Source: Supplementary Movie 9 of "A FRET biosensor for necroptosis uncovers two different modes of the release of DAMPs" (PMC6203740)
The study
The authors image necroptosis, a regulated form of necrosis, in single cultured cells. They ask how danger-associated molecules, such as the nuclear protein HMGB1, get out of dying cells.

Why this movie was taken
It follows HMGB1 inside and outside one cell at the same time. A mouse fibrosarcoma L929 cell expressing HMGB1-mCherry sits in a microfabricated well whose glass is coated with anti-mCherry antibody. It is treated with TNF plus the caspase inhibitor zVAD to induce necroptosis. Upper panel: TIRF fluorescence (magenta), which reports HMGB1-mCherry outside the cell captured on the coated glass. Lower panel: bright field merged with epifluorescence of HMGB1-mCherry inside the cell (magenta). Frames are about 2 min apart; the printed clock runs from 0 to 359 min. Whether 0 min is the moment of treatment is not stated. The printed scale bar is 50 µm (the supplement's text says 25 µm, and calls the panels left and right).

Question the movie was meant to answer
Does HMGB1-mCherry leave this cell, and if so, when and over how long?

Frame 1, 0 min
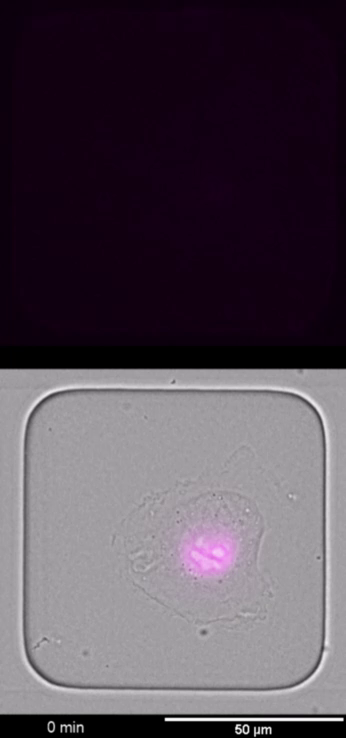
This L929 fibroblast is still intact and holds its HMGB1-mCherry inside, almost all of it in the nucleus. HMGB1 is a small protein that binds and bends DNA, exchanging rapidly on and off chromatin; once outside a cell, it acts as a danger signal to immune cells. Here the reporter fills the nucleus. The pale bodies inside it owe their brightness to bright-field contrast, not to extra reporter, and are probably nucleoli. The haze around the nucleus could be out-of-focus nuclear light or a small cytoplasmic pool.

From other work, TNF with caspase-8 blocked by zVAD lets RIPK1 and RIPK3 activate MLKL, which moves to the plasma membrane and permeabilises it. HMGB1 must then get past two barriers: it has to leave the nucleus and cross the damaged plasma membrane. The antibody-coated glass captures what escapes, so loss from the cell and arrival outside can be timed together in a well holding a single cell.

At present the cell is flat and well spread, with thin, ruffled margins and no swelling or ballooning, so its membrane is probably still sealed. The capture surface is essentially dark. A barely perceptible patch beneath the nucleus is more likely stray light from the bright nuclear pool than released protein. Necroptotic signalling may already be under way, but nothing here shows it.

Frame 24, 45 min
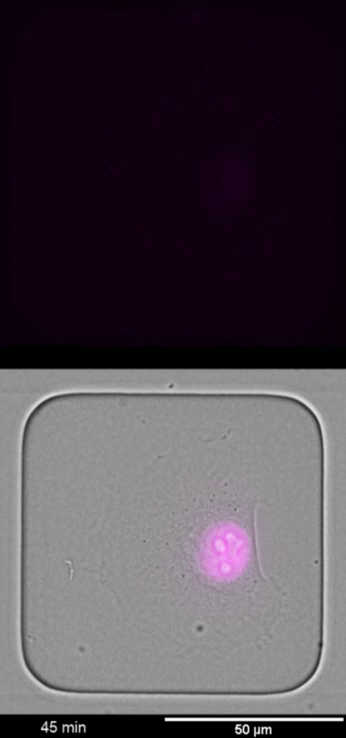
The cell is still alive and actively spreading, with no sign yet of necroptotic membrane failure. Its ruffled margin moves outward, mostly within the first 15 min, and then becomes so thin that only short, shifting ruffles mark it far from the nucleus. That remodelling needs ATP-driven actin assembly, so the cell is probably still energised. The smooth concave edge beside the nucleus persists and lengthens, probably a contractile actin bundle strung between adhesions.

The nucleus is already rotating: its nucleoli turn together counterclockwise by about half a turn until about 38 min, then swing back clockwise by some 80–90° by 44 min. The cytoskeleton therefore pulls on the nucleus with forces that can change sign within minutes.

HMGB1-mCherry stays in the nucleus, which becomes more sharply outlined as the cell flattens and drifts toward the concave edge. The faint patch on the capture surface is slightly clearer but has shifted with the nucleus. Captured protein should stay put, so this supports stray nuclear light rather than release.

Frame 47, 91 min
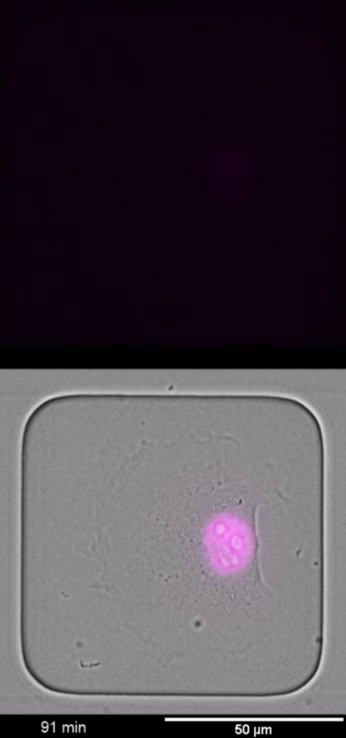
The cell is still alive and mechanically active, and its nucleus keeps rotating. The two round nuclear bodies and their irregular partner turn together, keeping roughly the same arrangement, by a little over half a turn counterclockwise in 46 min, interrupted by a brief clockwise swing of about 60° between about 68 and 73 min. This is rotation of the whole nucleus rather than reshuffling inside it, and fits the bodies being nucleoli. In other fibroblasts, dynein pulling along microtubules and actin flow turn the nucleus through its envelope linkages; either could be acting here, and the reversal suggests opposing pulls rather than one steady drive. Ruffles also keep forming and vanishing around the broad, thin margin, so the cytoskeleton is still energised.

By 91 min the nucleus abuts the smooth concave edge, which bows slightly beside it. HMGB1-mCherry remains concentrated in the nucleus, and the capture surface shows no growing deposit, only the faint patch beneath the nucleus. With no swelling either, the membrane is probably still sealed, though upstream necroptotic signalling could be advancing unseen.

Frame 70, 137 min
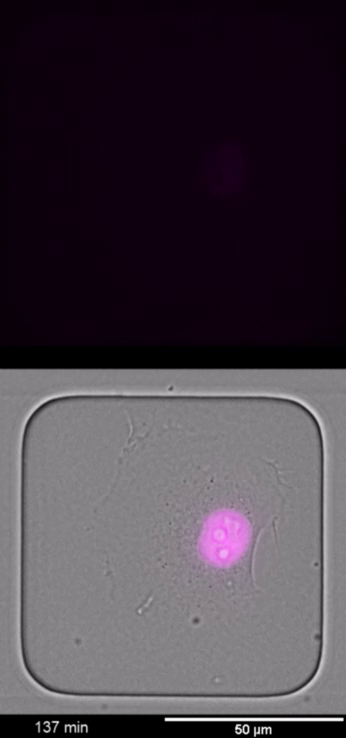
The cell remains alive and has not entered the lytic phase of necroptosis. Its nucleus keeps turning counterclockwise, now in a burst: the round bodies and their irregular partner rotate together by roughly 150° overall, most of it between about 118 and 126 min, followed by a slight clockwise turn back by 131–137 min. Such stop-and-go motion suggests shifting force balance, perhaps as motors or actin linkages engage and release.

The margin is still remodelling. After a flurry of ruffles at about 105 min, two pale round vesicles, roughly 2 µm across, appear just inside the same part of the margin and travel to the nucleus by about 118 min. They are probably macropinosomes, closed off from the ruffles and carried inward, as a live cell would do. By 137 min long, branched ruffles lie far from the nucleus, and new ones lie beyond the upper part of the smooth concave edge, whose visible arc has shortened. The cell may be pushing a lamella out past that edge, which requires live actin assembly.

HMGB1-mCherry stays nuclear with no clear loss. On the capture surface the faint patch flickers but follows the nucleus and leaves no trail, again favouring stray light. Release, if it comes, has therefore not detectably begun by 137 min.

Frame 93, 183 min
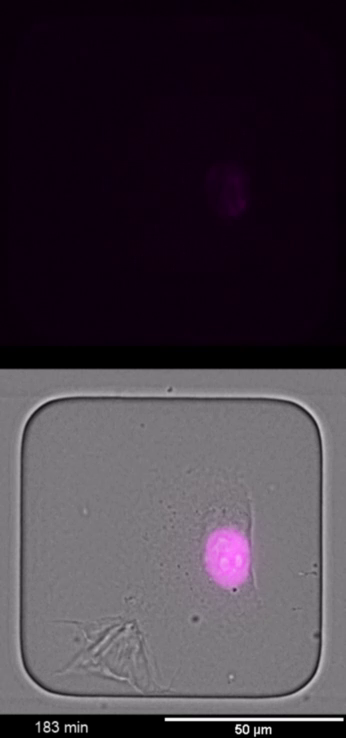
The cell is still alive and under mechanical tension, but its activity has become lopsided. Ruffles keep appearing and vanishing around the margin until about 167 min. At about 168 and again at 172 min a smooth-edged lobe of cytoplasm bulges beside the nucleus and is gone in the frame between and afterwards, perhaps a bleb or a brief contraction. From about 177 min folds gather opposite the nucleus and by 183 min form a dense fan whose ridges converge. This looks more like a lamella losing its hold and buckling as it is drawn in than a fresh burst of protrusion, though both remain possible.

The smooth edge has straightened and lengthened while the nucleus shifts along it, presses against it and narrows, suggesting that a tensed actin bundle is squeezing the nucleus. The nucleus drifts back and forth by some 30–40° until about 175 min, then turns roughly 100° counterclockwise by 183 min.

HMGB1-mCherry remains nuclear. The patch on the capture surface brightens abruptly at about 170 min, when the nucleus also broadens, and stays brighter to 183 min, but it keeps the nucleus's outline and moves with it, without spreading. Probably the nucleus is now pressed closer to the glass, letting more stray light through. Without swelling or a lasting deposit, membrane rupture remains unlikely.

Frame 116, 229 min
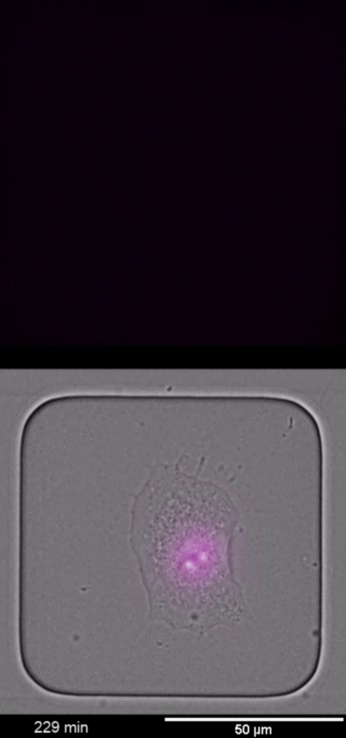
The cell has changed state: its lamella withdraws first, and then HMGB1-mCherry seems to leave the nucleus for the cytoplasm, crossing the first barrier. The fan of folds collapses by about 187 min and the margin draws back, so that from about 189 min a fringe of fine radial strands, probably retraction fibres, surrounds the cell. Nuclear rotation runs on for roughly another 100° and all but stops at about 197 min, with the nucleus still bright.

Haze around the nucleus rises slowly from about 200 min. The nucleus is slightly indented and a little dimmer by 213 min, then loses nearly half its signal between 215 and 229 min, when its boundary blurs into reporter spread through the cell body. A leakier nuclear envelope or loss of chromatin binding could cause this. Some dimming may be defocus as the cell thickens, but the wider haze favours redistribution. By 229 min the cell is smaller, granular and sharply outlined, which suggests failing adhesion or cytoskeletal support, perhaps with early membrane damage.

The capture surface shows no deposit, so release outside is not detectable yet. Its faint patch vanishes as the nucleus dims, supporting stray nuclear light as the source.

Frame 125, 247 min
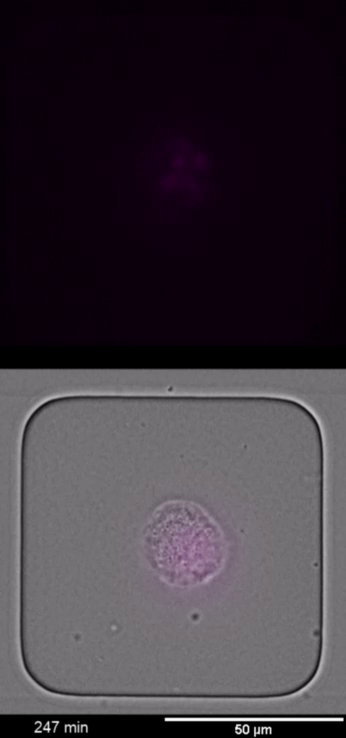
The dying cell lets go of the glass and rounds up, and HMGB1-mCherry may be starting to cross its second barrier, the plasma membrane. The margin pulls in mostly between 231 and 241 min. The tensed concave edge straightens by 235 min and bulges outward by 239 min, so its adhesions or actin bundle have probably given way. By 241 min a smooth, clear rim surrounds the granular contents, which could be water entry, though projected area alone cannot show swelling. By 247 min the footprint is less than half its size at 229 min and the outline is lumpier, perhaps from a failing membrane.

HMGB1-mCherry loses its nuclear outline, and the round bodies fade by 239 min, supporting redistribution into the cytoplasm, although rounding also blurs and dims it. From about 241 to 247 min the internal signal then holds steady, so little can have escaped.

The capture surface stays dark until a faint spot appears at 243 min, then grows into a mottled patch beneath the cell. Unlike the earlier patch, it appears after the nucleus has dimmed, and by 247 min a very faint haze reaches a few micrometres past the cell's edge, which favours early release. Cytoplasmic reporter lying close to the glass could still explain the spots; wider growth beyond the cell's footprint would settle it.

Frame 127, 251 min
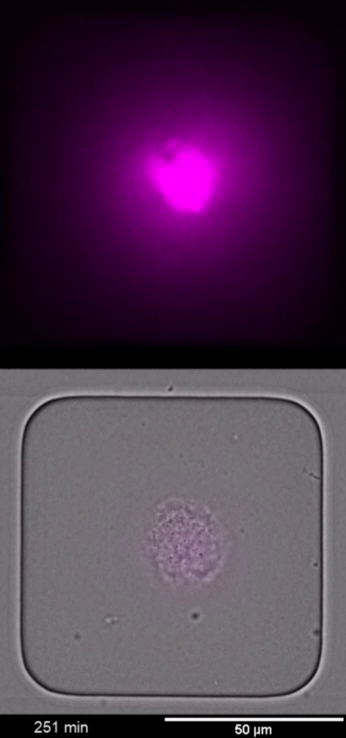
The plasma membrane has now failed as a barrier, and HMGB1-mCherry is pouring out of the cell. The mottled patch beneath it brightens into separate clumps by 249 min, with a faint surrounding haze. By 251 min the clumps have merged into a saturated mass, and a halo fading with distance reaches far beyond the cell's footprint. That spread meets the test set earlier and makes the faint 243–247 min signal probably the start of leakage.

The gradient suggests protein diffusing from the cell while antibody captures it along the way, though unbound protein and stray light may add to the halo. The clumps could mark local openings or pockets under the cell; reporter still inside but close to the glass may also contribute to the central mass.

Meanwhile the cell's bright rim breaks up, its outline fades and its internal reporter pales without obvious collapse, consistent with soluble contents escaping and a granular remnant staying behind. Release thus accelerates within minutes, some 30 min after nuclear dimming began.

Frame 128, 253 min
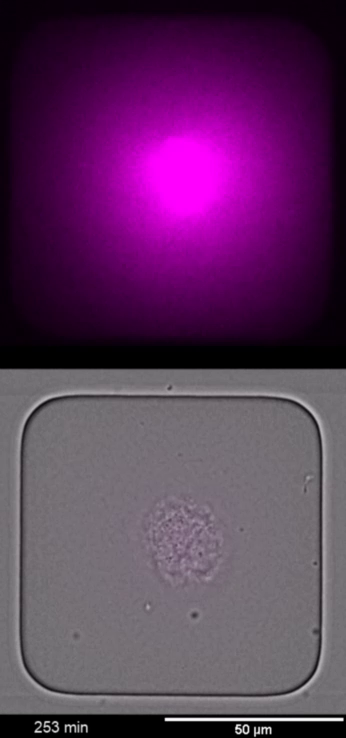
HMGB1-mCherry keeps escaping, and within these two minutes it reaches the whole floor of the well. The halo nearly doubles in its outer parts and now fades out along the well's rounded-square outline, so released protein has probably reached the walls. The gap in the central mass at 251 min fills in, leaving a rounder core about as wide as the cell remnant. The gap may have been membrane still pressed to the glass, or a region the leak had not yet reached; display saturation hides any further rise within the core.

A free protein this size should cross the well in seconds to tens of seconds, so a gradient still steep after minutes suggests that antibody captures much of it near the source. The cell may still be leaking, but bound protein alone could preserve such a gradient. Stray light may steepen the centre.

The cell now loses reporter faster than at any other time: its internal signal falls by about a third in these two minutes, to roughly half its level before the burst. The remnant keeps its size and granular texture meanwhile. That fits soluble protein draining through a permeabilised membrane as organelles and cytoskeleton stay behind, without the cell body being dispersed.

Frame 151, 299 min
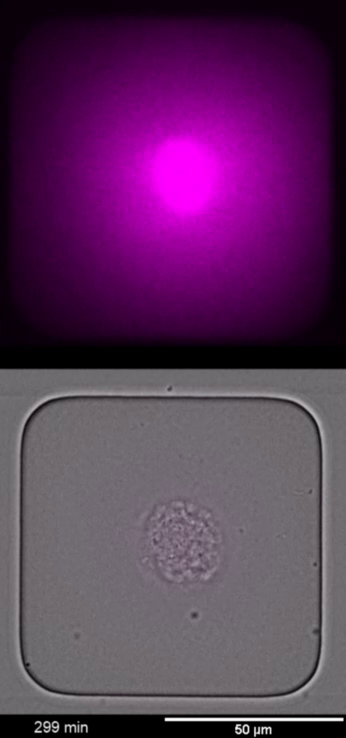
The release burst is largely over, leaving an inert remnant above a lasting record of its escaped HMGB1-mCherry. The halo keeps its centre and reaches the walls with only modest further change: the saturated core narrows, mostly by about 269 min, while the outer floor stays as bright or becomes slightly brighter. Free protein would have evened out long before 299 min, so the persistent gradient strengthens the case for antibody capture and does not require continuing leakage.

The shrinking core probably reflects loss of unbound or residual reporter near the glass. Slow unbinding and recapture farther out could also contribute; bleaching alone would not readily explain a steady outer halo.

The remnant stays in place, becoming slightly more compact and coarsely granular, with faint internal reporter that declines only a little further after about 259 min. Its organelles and cytoskeleton therefore probably hold together after the soluble contents have drained, perhaps with some HMGB1 still bound to chromatin.

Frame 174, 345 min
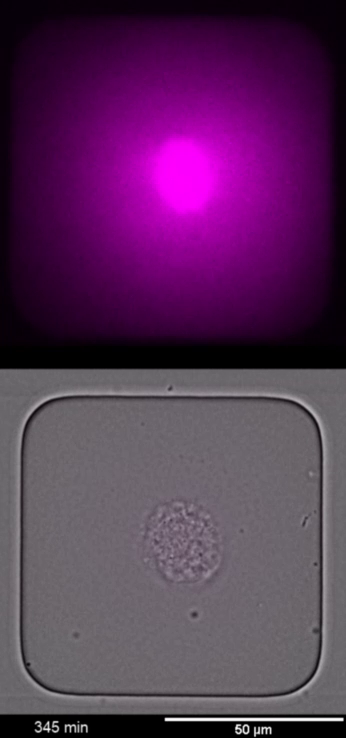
The dead cell has stopped detectably releasing HMGB1-mCherry, and what remains is a stable remnant over the record of its release. Over these 46 min the halo keeps its centre and slope and dims by only a few percent, with no new pulse, as expected if antibody holds the protein near where it landed. Slow unbinding or bleaching could explain that small loss.

The saturated core keeps shrinking, by roughly 15% in area, at about the same slow pace as after 271 min and several times more slowly than just after the burst. The quickly lost reporter has therefore probably gone, leaving a slow loss by unbinding, bleaching or drainage from the remnant. The core's fairly sharp edge against the smooth halo suggests a separate pool, either protein captured densely beneath the remnant or reporter retained inside it near the glass. Saturation prevents telling these apart.

The remnant stays attached, almost unchanged in size and coarsely granular, with faint internal reporter. Insoluble cytoskeleton, organelles and chromatin probably hold it together, without the living cell's ruffling or nuclear rotation.

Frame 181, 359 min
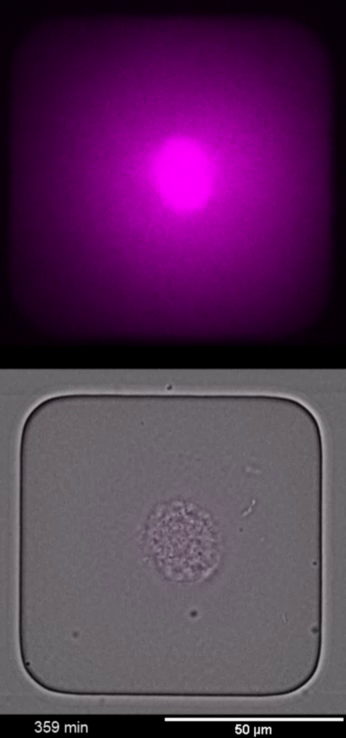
The dead cell hardly changes over these last 14 min, so its HMGB1-mCherry release has effectively ended. The halo varies little more than frame-to-frame flicker, the saturated core narrows by a few percent on its earlier slow trend, and the granular remnant stays attached with faint internal reporter. Small loose particles keep drifting through the well, so its fluid is not stagnant, yet the gradient holds. That again favours protein bound to antibody.

For this cell, then, HMGB1 does leave, in two steps. It seems to spread from the nucleus into the cytoplasm mostly from about 215 min, and is first detectable outside at about 243 min, probably once the plasma membrane leaks. Most visible release comes in a burst around 249–253 min, after which the signal on the well floor is close to its final level, and the pattern settles by about 269 min. That makes visible release last roughly 10–25 min, close to the burst mode, ending within 10 min, described for such cells, and unlike the sustained mode that runs beyond 100 min (PMC6551708). A slow tail beneath the saturated core could go unseen, and delayed loss of unbound protein could make release look longer.

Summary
TNF with caspases blocked by zVAD is known to drive RIPK1–RIPK3–MLKL signalling, which permeabilises the plasma membrane. HMGB1 must leave the nucleus and then cross that membrane to act as a danger signal. This L929 cell stays alive for about three hours: it spreads, ruffles and turns its nucleus, mostly counterclockwise but with reversals, with HMGB1-mCherry held in the nucleus until about 207 min. The lamella begins to withdraw at about 180–190 min and nuclear rotation stops at about 197 min. The nucleus then dims, mostly between 215 and 229 min, as reporter seems to spread into the cytoplasm, and the cell rounds up mostly between 231 and 241 min. Faint signal appears on the capture surface at about 243 min and is mottled by 247 min. A burst at 249–253 min then spreads HMGB1-mCherry across the well floor, while the internal reporter falls by about half. The pattern settles by about 269 min. Afterwards a granular remnant stays attached, and the lasting gradient fits antibody-bound protein preserving the record of release.

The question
Yes, HMGB1-mCherry leaves this cell. The movie answers this clearly for whether and when, and partly for how long. The 0 and 137 min frames show nuclear reporter and no deposit outside. The 247 min frame shows probable early leakage, and 251–253 min shows unmistakable release far beyond the cell while its internal signal falls. Most visible release takes only a few minutes; including onset and settling, it lasts roughly 10–25 min. That resembles the burst mode reported for such cells, over within 10 min, rather than the sustained mode lasting more than 100 min (PMC6551708); in a companion movie of a sustained cell the capture signal climbs for over two hours. The 299–359 min frames show no further pulse. Display saturation and retained reporter could hide a slow tail, and lingering unbound protein could lengthen the apparent release. Times are on the movie's clock, not necessarily from treatment, and this is one cell.

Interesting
First, HMGB1 seems to leave the nucleus about 20–30 min before detectable release, so the nuclear barrier may fail first. Rounding and defocus also dim the nucleus, but two companion cells show the same order with a lag of about 30–45 min, and related work reports it too (PMC6551708), so confidence is fairly good for the order and lower for the mechanism. Confocal imaging with an inert nuclear-localised reporter and a chromatin marker could separate envelope leakage from loss of DNA binding.

Second, the lamella starts to retract about an hour before the burst, ahead of nuclear dimming, and the cell then rounds up without any increase in footprint. Ion entry or energy loss may disable the cytoskeleton before protein escapes. The order is fairly certain, the cause is not. In a companion movie of the same treatment the cell also turns granular and rounder before a membrane-impermeant dye enters. Calcium, ATP and actin reporters with such a dye, with or without MLKL, would test it.

Third, the nucleus rotates from the start, in bursts with brief reversals, then stops at about 197 min, before dimming. The rotation is clear, but a link to necroptosis is speculative: it may be ordinary fibroblast behaviour, and the stop may simply follow the withdrawal of the lamella. Tracking many treated and untreated cells, with dynein, actin or RIPK1 inhibited, would test whether stalling predicts death.

